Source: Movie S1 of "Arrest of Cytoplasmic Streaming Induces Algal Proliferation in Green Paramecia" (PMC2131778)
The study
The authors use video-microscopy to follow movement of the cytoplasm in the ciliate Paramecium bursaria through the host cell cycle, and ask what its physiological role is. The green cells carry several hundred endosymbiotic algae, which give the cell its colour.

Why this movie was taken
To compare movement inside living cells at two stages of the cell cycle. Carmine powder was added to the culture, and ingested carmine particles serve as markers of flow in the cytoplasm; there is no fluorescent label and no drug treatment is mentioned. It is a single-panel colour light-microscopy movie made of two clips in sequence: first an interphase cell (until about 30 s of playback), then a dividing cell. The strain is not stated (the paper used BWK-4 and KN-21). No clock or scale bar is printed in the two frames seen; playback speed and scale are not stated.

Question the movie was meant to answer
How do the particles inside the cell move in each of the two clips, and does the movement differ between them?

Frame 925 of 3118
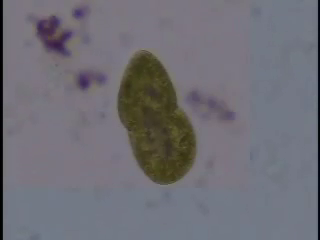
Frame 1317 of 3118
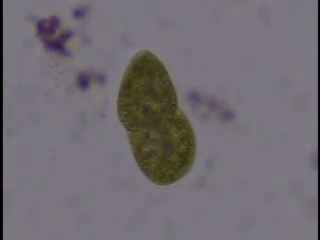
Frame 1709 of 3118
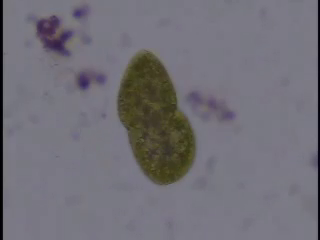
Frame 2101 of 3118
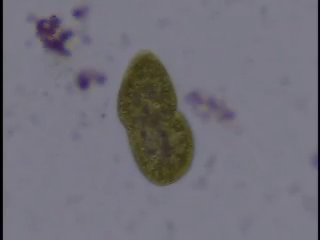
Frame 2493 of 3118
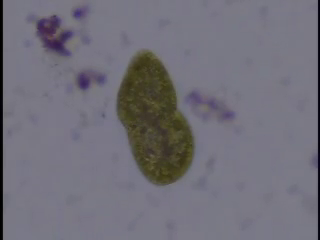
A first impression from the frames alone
Streaming is absent while the passage between the future daughters is still wide open. Frames: no dark body crosses the waist or follows a flank in about 2200 frames, yet the waist stays nearly as wide as the lobes and does not visibly narrow. The interphase cell carried a body almost half its length in under 400 frames. Inference: the closing furrow is unlikely to be the obstacle, so the driving machinery was probably switched off or disassembled earlier. The companion nocodazole movie makes loss of microtubules plausible, but it is untested here. The comparison is one cell per stage and assumes equal playback speed.

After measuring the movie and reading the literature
Dividing paramecium's interior stands still, waist still wide
In 3 of 3 filmed dividing paramecia the circulating flow is missing inside both halves, and in the two whose waist could be measured it is still about 90% as wide as the cell, so pinching at the waist alone is unlikely to have stopped the flow; the real cause was not tested.

What cannot be tested comes first. None of the material images microtubules or motors in a dividing cell, and none films the moment streaming stops. The cause of the arrest, and whether it precedes furrowing, are therefore open.

A resting green paramecium stirs itself: its contents circle the cell, up one flank and down the other. In the first clip flow mapping recovers one loop at about 1 pixel per 24 frames, with streaks running opposite ways along the flanks.

In the dividing cell the loop is gone. Net motion matches that of a nocodazole-treated cell. Dark bodies wander a median of 4 pixels in 2136 frames, against 16 pixels in 582 frames before division; one of 25 changed side, and it sat on the line. An artificial rotation a tenth as fast as normal streaming was detected in each lobe, while the real lobes gave values near zero. The other two dividing cells, in Movies S3 and S4, also lack a loop in either half: 3 of 3 cells, 6 of 6 lobes. The S4 test is coarser, and S3 has no interphase clip to compare. The waist stays at about nine tenths of the widest lobe in both cells measured. The first reader's observation stands.

The reading needs correcting. A broad outline is not an open passage. Movie S4 shows a pale, alga-free line across a waist of the same relative width, which the authors call a septum and hold responsible for the arrest. None is visible in Movie S1, but one focal plane cannot rule it out.

Still, a wall alone is a poor full explanation. If the flanks were driving flow, each half should turn in its own smaller loop, and none does. The authors also state, without data, that streaming stays off for about 30 minutes after the daughters part. I put about 60% on loss of drive in both halves. Against it: the S4 line, the unproven assumption that half a cell can sustain a loop, and a very slow creep at long lags that whole-cell turning explains only in part.

Slower playback is unlikely. Compression is a more serious rival, since pressure alone stops streaming and mounting is not described.

The arrest is the paper's headline, visible in Fig 1A at a moderate waist, so it is not new. New are only the per-half measurements and their conflict with a septum-only cause. I found no paper making that argument, though older ciliate literature was out of reach. The decisive test is to film cells from before furrowing and stain microtubules in sister samples.

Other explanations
(a) Authors' septum at the constriction as sole cause (about 20-25%). For: Movie S4 shows a pale alga-free line across the waist although the outline is still about 0.9 of lobe width, so a wide outline does not mean an open passage; S3's legend says particles never cross the plane. This is the main flaw in the first reader's wording. Against: no distinct bright peak at the S1 waist at the filmed focus, where the waist holds an irregular dark alga-poor patch; no loop in either lobe in 3 of 3 cells; reported persistence after separation.
(b) Compression or mounting (about 10%). For: coverslip pressure arrests interphase streaming and mounting of the filmed dividing cells is not described. Against: the paper marks both dividing stages CS- (algal counts from n=10 and n=9 cells) and interphase CS+ (n=14) (Fig 1B).
(c) Slower playback of the second S1 clip (under 3%). It would have to be tenfold or more; no slow motion is stated, S3's speed-up is, and S3 at 4x speed still shows no rotation; Fig 1A with printed times shows a dividing cell static over 60 s. No independent clock was found.
(d) Macronucleus or crowding plugging the waist (under 5% as sole cause). The dark patch in S1 could be nuclear, but a plug would not remove flow within both lobes.

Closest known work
Nearest: PMC2131778 (the source, opened in full). Same: arrest in dividing P. bursaria, same movies. Different: it blames a septum and measures neither waist width nor per-lobe flow. Left as new: only the measured absence of a loop in each half (3 of 3 cells), the waist ratios, and the argument that these fit a septum-only cause poorly.
PMC4987690 (opened by keyword): 'streaming' found only in its citation of the source. PMC11678095 (opened by keyword): streaming carries vacuoles and crystals, nothing found on division. PMC11839807 (opened by keyword): slowing of streaming used as a reason to stop observation, nothing found on division. The source's reference [3] (microtubule, dynein and pressure dependence) was not found in the open collection and is known only through the source. From memory, unverified: older Paramecium work on internal microtubules reorganising in division; searches 22, 24, 27 and 30 did not return it.

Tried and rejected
First-pass PIV without subtracting whole-cell shift showed a late uniform drift of the dividing cell (0.18 px per 24 frames); removed in a check. Circulation of about 0.9 px per lobe at 1200-frame lag was not counted as streaming because the cell turns about 2.7 degrees over the clip, but this does not explain all of it. Waist narrowing from the fixed threshold was larger than with Otsu, so part of it is colour drift. Contractile-vacuole clock: strongest oscillations lay at the edge or in streaming zones, unusable. Pixel jitter as a clock: inconclusive. S3 was measured only between frame jumps, with hand-drawn outlines; part of the cell leaves the field. One focal plane cannot exclude a septum in S1.

